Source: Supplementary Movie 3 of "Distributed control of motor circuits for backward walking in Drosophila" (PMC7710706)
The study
Moonwalker Descending Neurons (MDNs) run from the brain to the ventral nerve cord (VNC) and were already known to make flies walk backwards. The authors look for the VNC neurons through which MDNs act, using trans-synaptic labelling, calcium imaging and behaviour.

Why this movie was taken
It is an initial survey with a broadly expressed sensor. The central nervous system of an adult female is dissected and imaged ex vivo by two-photon microscopy. MDNs carry the red-light-gated channel Chrimson88 (MDN-1-GAL4); neurons in general carry the calcium sensor GCaMP6s (57C10-LexA), brighter when calcium rises. Left: maximum projection of the raw VNC signal (grey), averaged over 10 repeat sessions. Right: matching map of fluorescence change (ΔF/F0), colour scale 0 (dark blue) to 5 (red). Red squares mark red light; the usual protocol is 20 s of pulsed light starting 10 s into a 60 s session. One volume (27 slices, 6 µm apart) per second, played at 5 frames per second. No scale bar.

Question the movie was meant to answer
Does calcium in VNC neurons change when MDNs are activated, and if so where and when?

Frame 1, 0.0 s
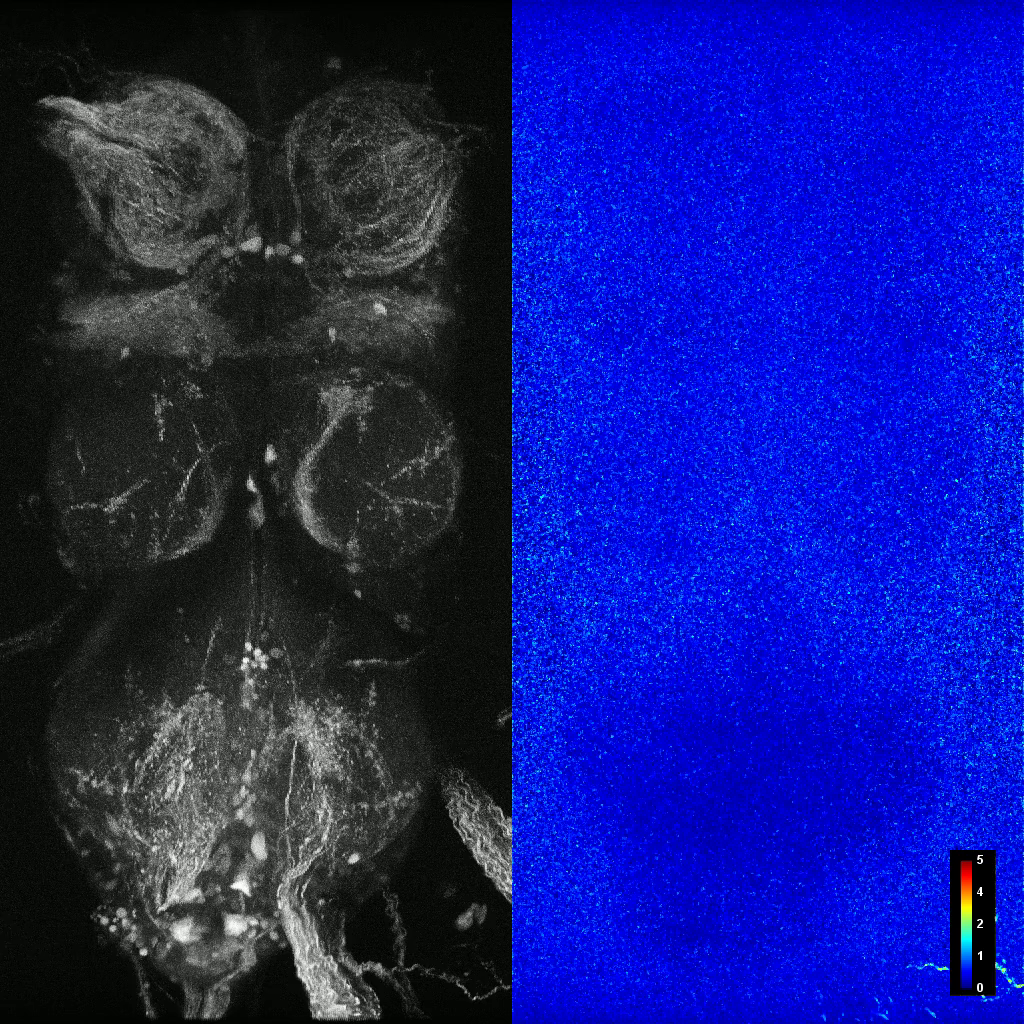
This is the fly's ventral nerve cord, the counterpart of a spinal cord, with its paired leg neuropils ordered from front to hind legs and the abdominal ganglion at the tapered posterior end. Leg neuropils contain sensory axon endings, local interneurons and motor neuron dendrites, and the severed peripheral nerves still show their axon bundles. From other work, MDNs are two pairs of brain neurons whose axons descend into the cord and recruit leg circuits for backward walking. Red light will open Chrimson88, depolarizing the MDNs. GCaMP6s should then report calcium entry in the neurons they recruit, directly or through intermediates, and in the MDNs themselves if they carry the sensor. With the legs gone, any response should arise without movement-driven sensory feedback.

At present the cord is at rest: no light marker is showing and ΔF/F0 stays close to zero throughout the neuropils, with no coherent active region. The brightly visible tracts and somata in the raw image therefore reflect sensor expression and resting calcium, not a response. The speckle is mostly noise where baseline fluorescence is low, and the raised signal along a thin nerve outside the cord is probably displacement, since it is a loose, free strand.

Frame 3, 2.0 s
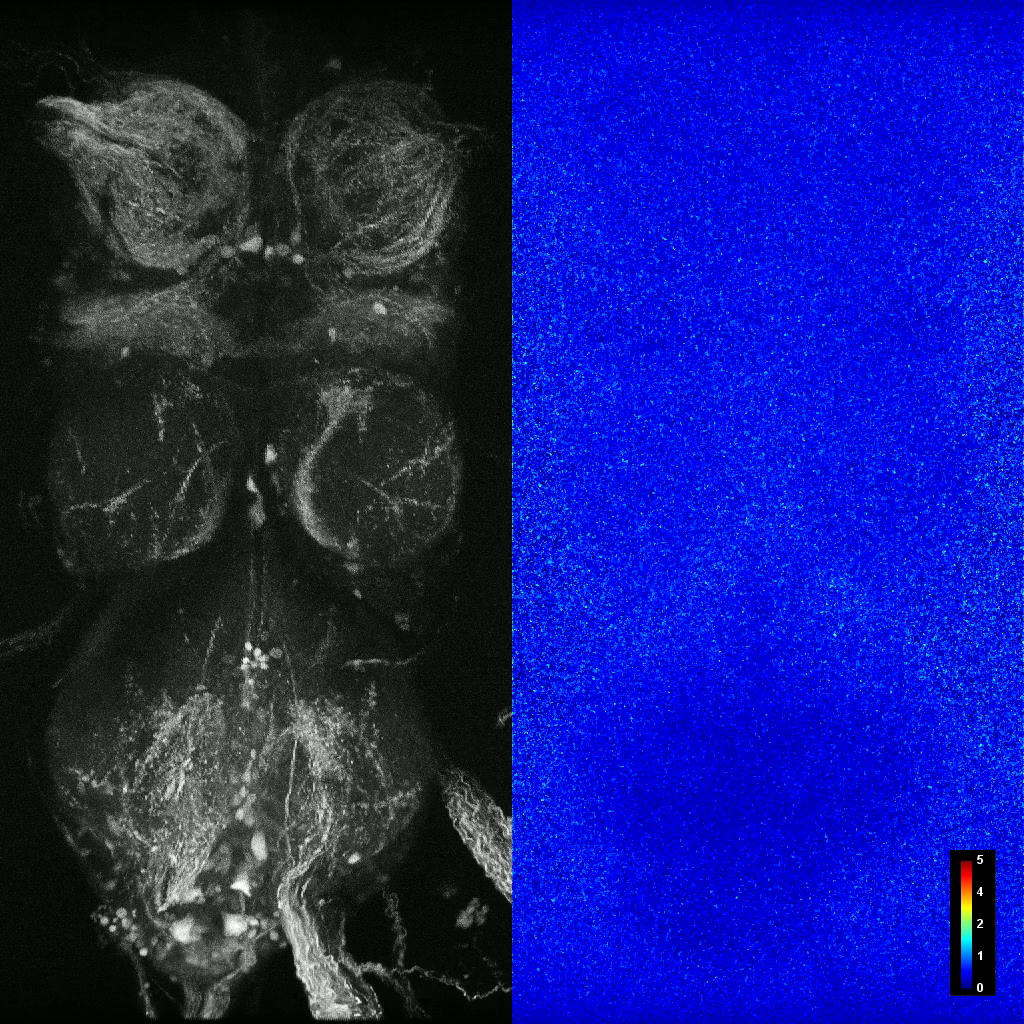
The cord stays at rest before stimulation: no light marker has appeared, and ΔF/F0 remains near zero in all the leg neuropils and the abdominal ganglion, with only speckle that changes from volume to volume. The MDNs are therefore not yet driving a detectable response. Raw sensor fluorescence has crept up by about 2-3% since scanning began, but by similar amounts in all the neuropils and in the severed nerve stump, so this looks like a general optical or sensor drift and not a circuit being recruited. The imaging laser is thus not visibly driving the circuit through Chrimson88, although a steady low-level effect would be hidden in F0.

This quiet does not mean that every neuron is silent. Averaging ten sessions cancels spontaneous activity that is not locked to the start of a session, and tonic firing would be absorbed into the baseline.

The signal along the loose nerve strand was gone by the next volume while the strand itself remained in place, which fits a brief displacement better than sustained axonal calcium entry.

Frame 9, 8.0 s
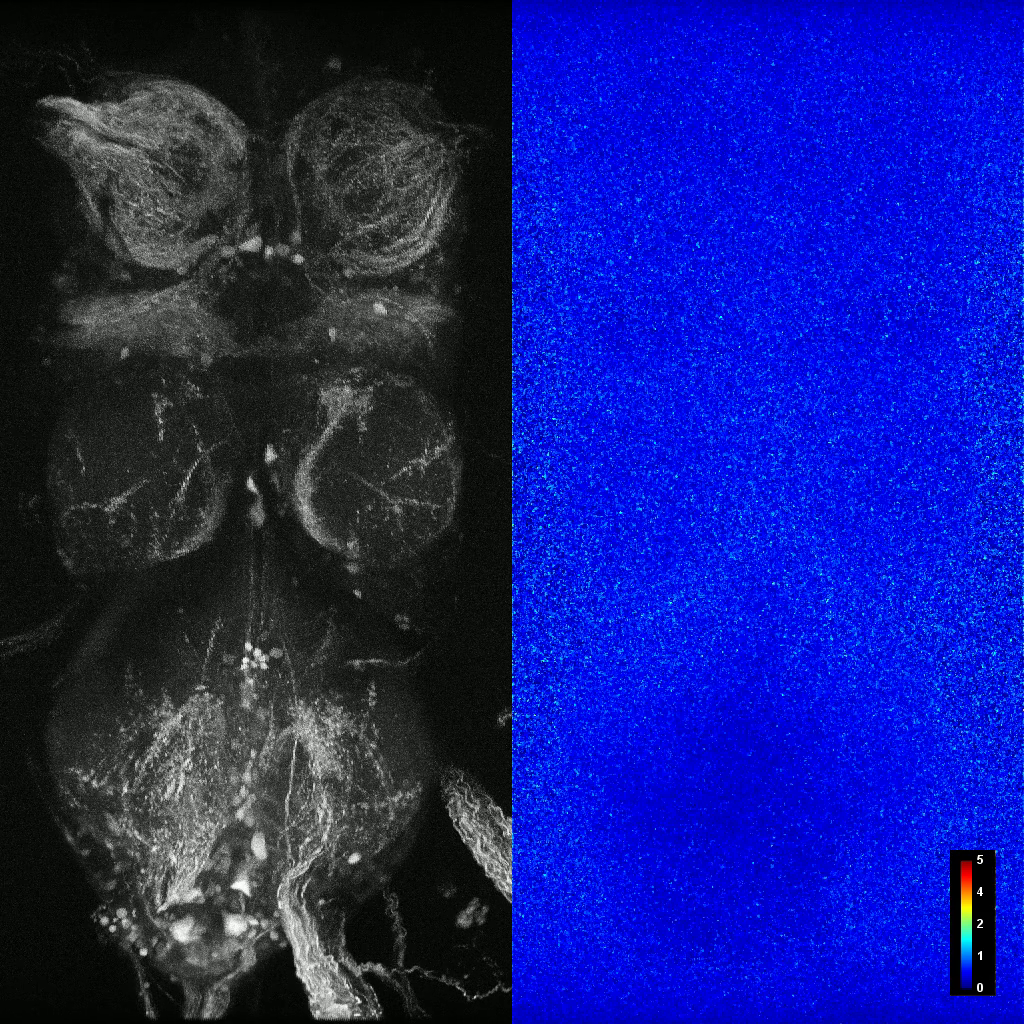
The cord remains at rest through six more volumes: no light marker has appeared, and neither the leg neuropils nor the abdominal ganglion develops a calcium rise that outlasts the flicker between volumes. The large somata along the midline and at the posterior tip also keep their brightness, so they show no sign of a slow calcium change building up.

The darker, smoother zone over the hind-leg and abdominal neuropils has been there since before this interval, so it is not inhibition setting in. Sensor fluorescence is strong there, which probably just makes the ratio less noisy.

This steady baseline makes the coming test cleaner: a rise that begins with the light, and is confined to particular neuropils or somata, could be attributed to MDN activation rather than to drift or to activity triggered by the start of scanning.

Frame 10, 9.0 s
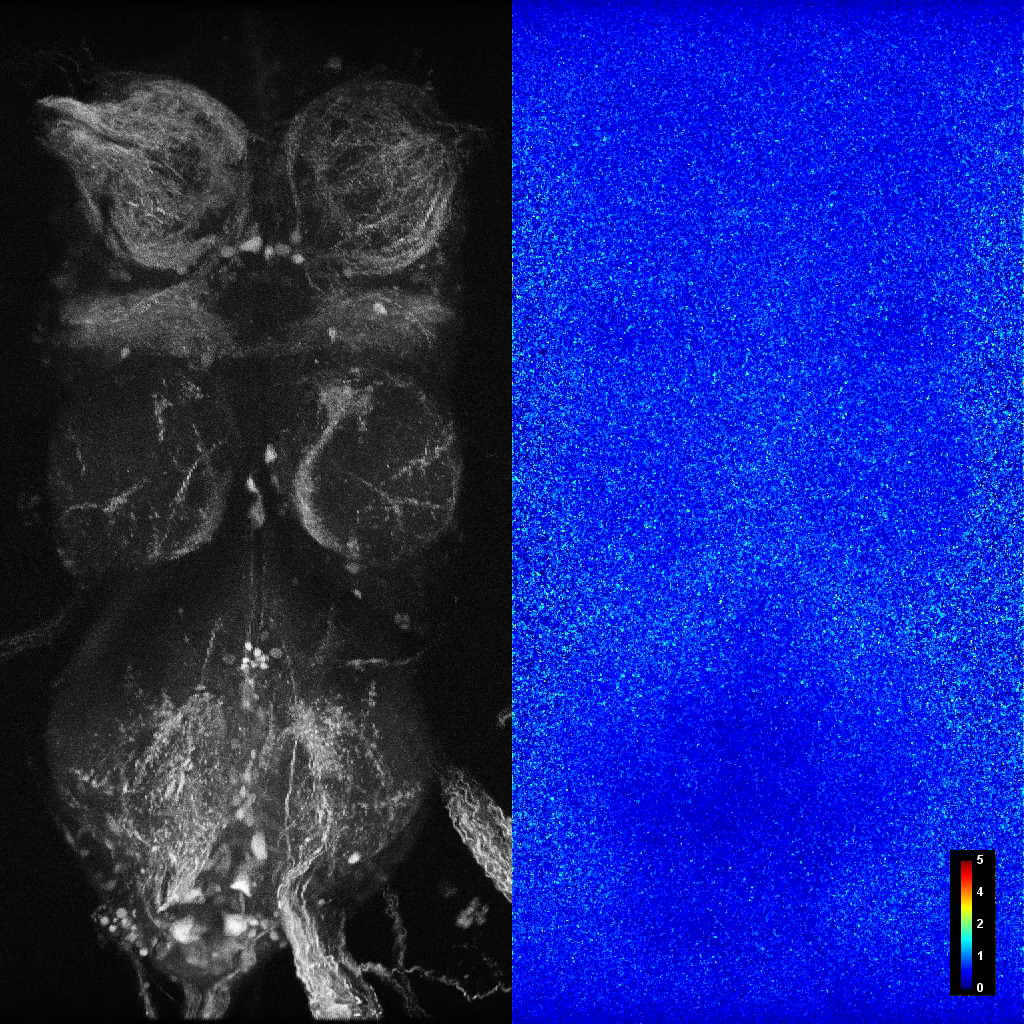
The cord still shows no identifiable neural response, and no light marker has appeared, so this is best read as the last part of the rest period. ΔF/F0 does rise slightly over much of the map, but the rise does not follow the anatomy of a circuit: it extends past the edges of the cord and is strongest where there is little labelled tissue. The heavily labelled hind-leg and abdominal neuropils stay near zero, as does the bright band between the front- and middle-leg neuropils, probably the accessory mesothoracic neuropil.

The sensor itself reports no change: raw fluorescence in every neuropil, and in the empty space beside the cord, is the same as one volume earlier, to within about half a percent in tissue. That argues against calcium entry and also against red light leaking in before the marked onset. The likeliest cause is in the arithmetic. If the preceding volumes define F0, their noise is partly cancelled in the ratio, and this volume, the first outside that window, shows its full noise, mostly where F0 is low. The circuit is therefore unchanged, and the smooth posterior zone again reflects strong sensor fluorescence and not inhibition.

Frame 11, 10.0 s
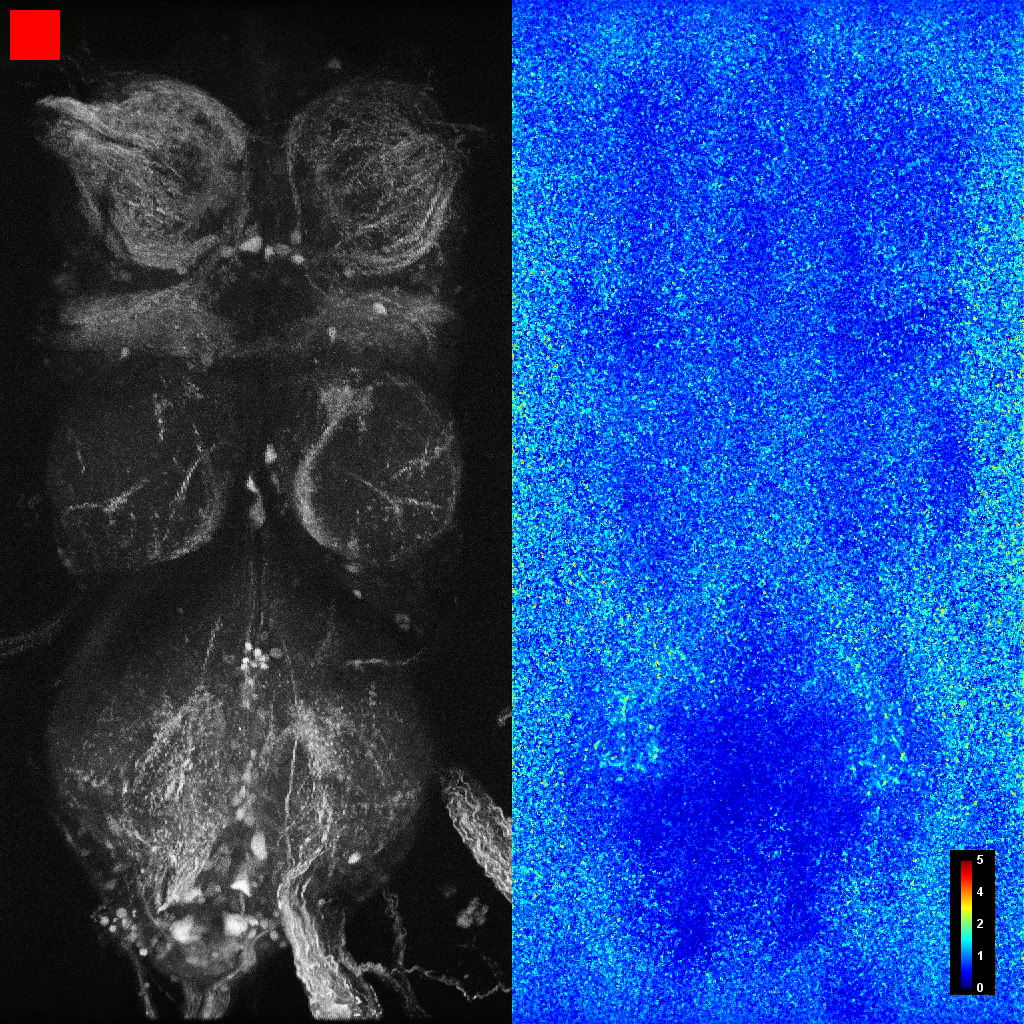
The hind-leg neuropils give the first recognizable response as the red light comes on. Two patches, one in the lateral part of each hind-leg neuropil, rise to roughly 1-2 in ΔF/F0 with a branched, granular texture that was absent one volume earlier, and the raw signal brightens in the same places. Their rough mirror symmetry and neurite-like texture suggest calcium entry into local arbors, as expected if the bilateral MDNs excite leg circuits on both sides. The arbors could be those of interneurons, motor neuron dendrites or the MDNs themselves; pan-neuronal labelling and one volume per second cannot separate direct from relayed activation.

The front- and middle-leg neuropils show no comparable structured rise, while the medial hind-leg neuropil and most of the abdominal ganglion stay near zero, so the early response looks local. The broader increase is not calcium: unlike the change at 9.0 s, it appears in the raw signal too, which rises by about a fifth in the empty space beside the cord, so red light is probably reaching the detector. Whether the patches persist will test them as a neural response.

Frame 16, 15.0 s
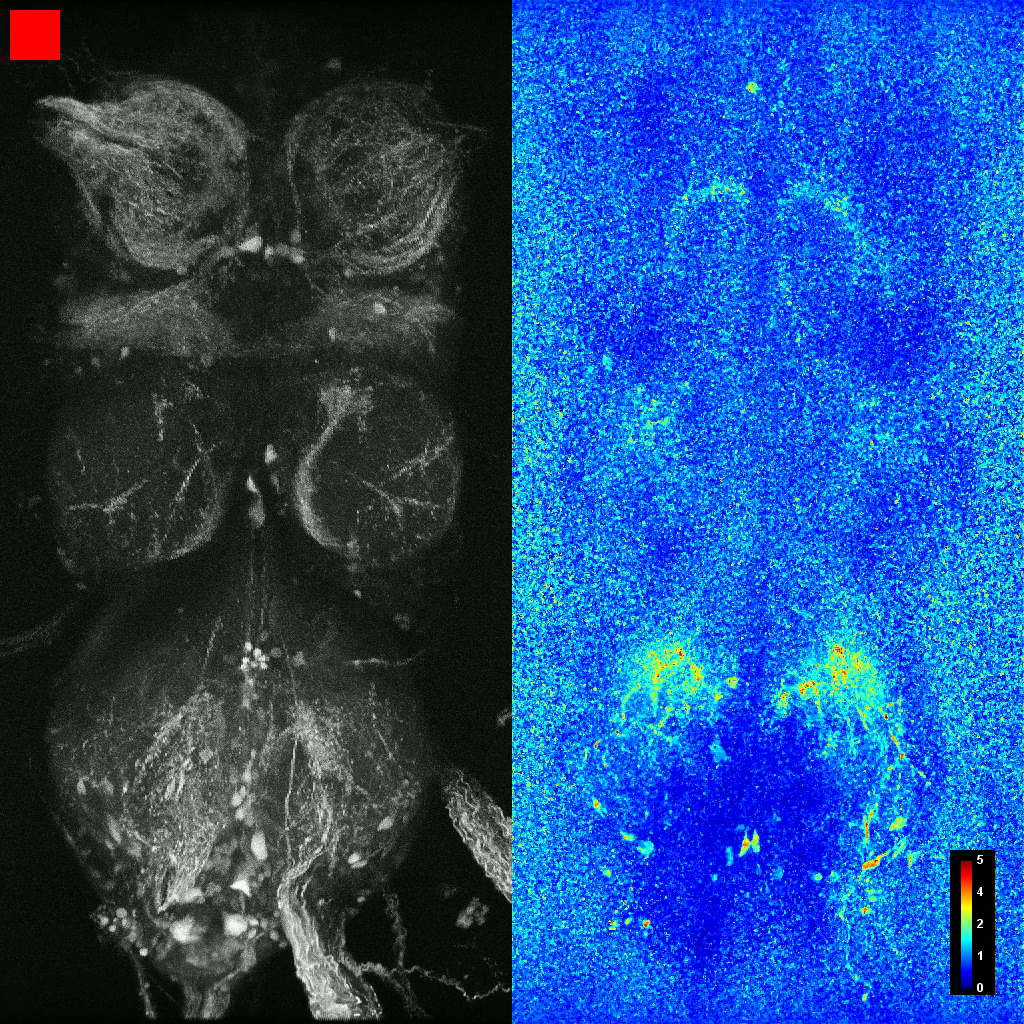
The hind-leg circuits are now strongly and persistently recruited, which confirms the neural response suspected at 10.0 s. Within one volume, calcium rises in the anterior part of both hind-leg neuropils to about 2 in ΔF/F0 on average, with hot spots of 3-4, and stays there through 15 s, so continued MDN drive sustains activity. Weaker paired arcs appear in the front-leg neuropils at 11 s and faint patches in the middle-leg neuropils, so the command reaches all three leg segments unequally. A compact spot at the anterior midline, ahead of the front-leg neuropils, also rises from 11-12 s to nearly 3; it could be a soma or a descending axon. The local lateral onset at 10.0 s may partly reflect slices scanned after the light began.

Responses differ in timing. The lateral hind-leg arbors peak around 11 s and partly fade, perhaps through adaptation or inhibition. A posterior midline pair of probable somata responds by 11 s, whereas cell bodies along the hind neuromere's lateral margins brighten mostly from 12 to 15 s, also in the raw signal. A soma at the front edge of one middle-leg neuropil starts a slow climb at about 12-13 s. Insect somata often lag their neurites because calcium signals build up slowly there; later recruitment is also possible.

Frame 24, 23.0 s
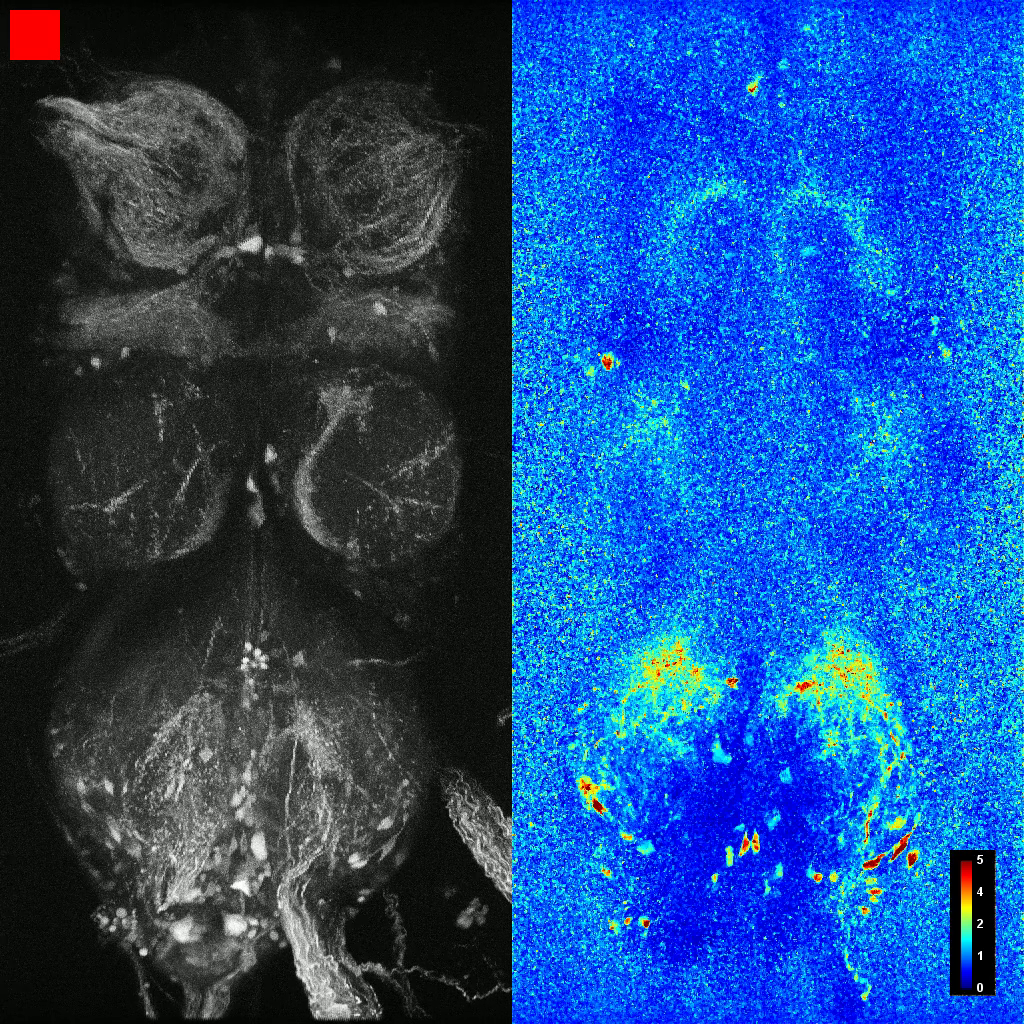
The hind-leg circuits keep accumulating calcium under sustained MDN drive, but their parts change at different rates. The anterior hind-leg neuropil has nearly levelled off, rising only slightly, whereas many cell bodies along the hind neuromere's lateral margins climb steadily, several reaching the top of the scale. On the side that lagged at 15 s, one lateral soma is strong by 18-20 s and a neighbour follows by 22-23 s. A round soma behind them has instead stopped rising, holding at about 2. The soma at the front edge of one middle-leg neuropil goes from faint to near the top of the scale by 20-22 s; its counterpart opposite climbs more slowly, to about 2.5. A thin process along one hind-leg nerve, faint at 15 s, is clear by 16-18 s and holds at about 2. It is probably a motor axon, since severed sensory axons have lost their somata and peripheral input, so MDN drive may reach motor output.

Slow somatic calcium build-up could explain the steady climbs, while cells with later onsets may be reached through intermediates. Lateral neurites are now about as strong as at their first peak, so the fading noted earlier was not lasting adaptation. The middle-leg patches are now more clearly paired, but the hind legs still dominate, and the medial hind-leg and abdominal neuropil remains mostly quiet, arguing against general excitation.

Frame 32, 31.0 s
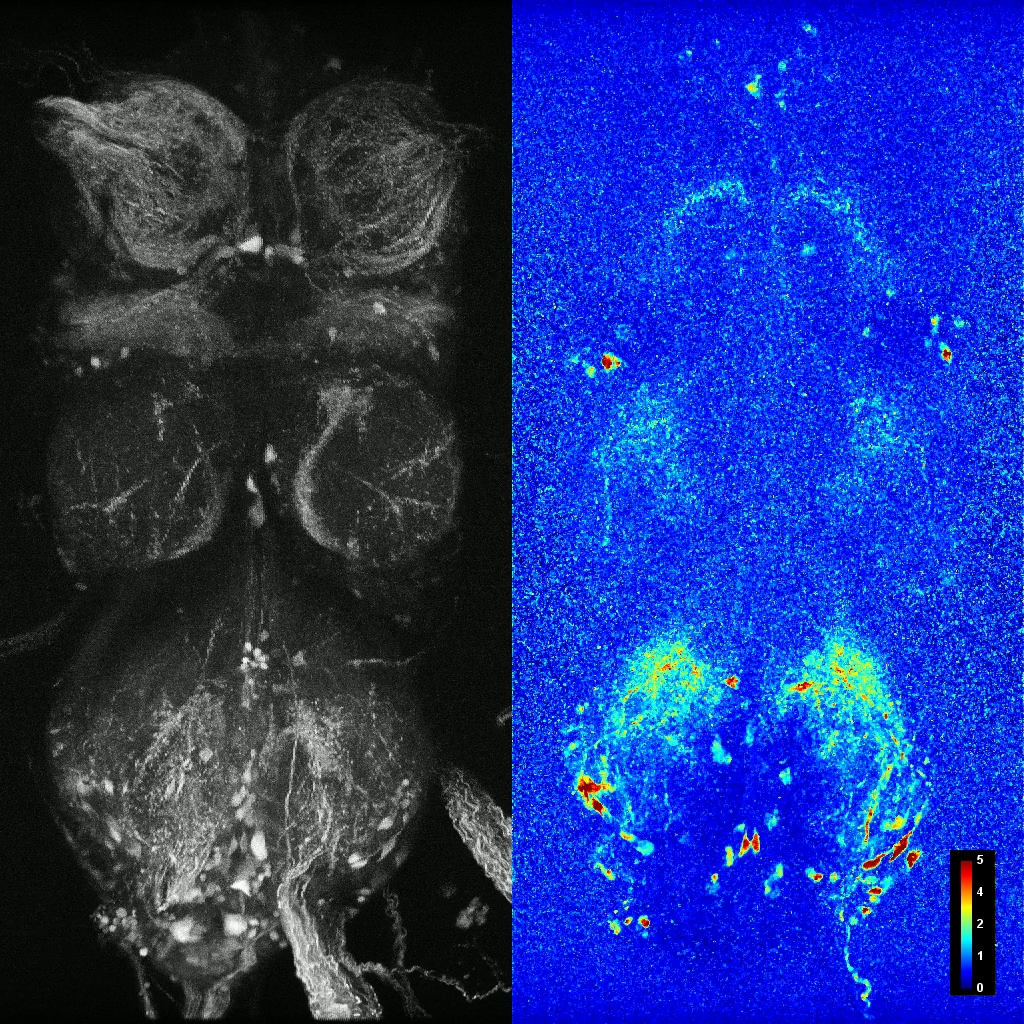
The recruited leg circuits remain calcium-loaded just after MDN drive ends: the light marker is last present at 29 s and gone by 30 s, yet hind-leg neuropil and somata stay well above baseline at 31 s. The anterior hind-leg neuropil holds at about 2.5 under light, then dims to about 2.1, while several lateral somata stay near the top of the scale. Slow calcium clearance and GCaMP6s decay could explain this lag; continued firing is also possible.

The diffuse signal falls abruptly with the light, inside and outside the cord, supporting the stray-light explanation; its loss may account for some of the neuropil dimming. The paired front-leg arcs and middle-leg patches persist above the lower background, so they are neural. With that background gone, a thin active process also stands out at the lateral side of the middle-leg neuropil, clearest on one side.

Late in stimulation, the second middle-leg soma strengthens until it nearly matches its counterpart, making that response bilateral; it began slowly and peaks around 31 s, just after the light. The probable motor axon in the hind-leg nerve has not dimmed by 31 s, although the neuropil already has, so motor output or its calcium load outlasts the first fall in neuropil activity.

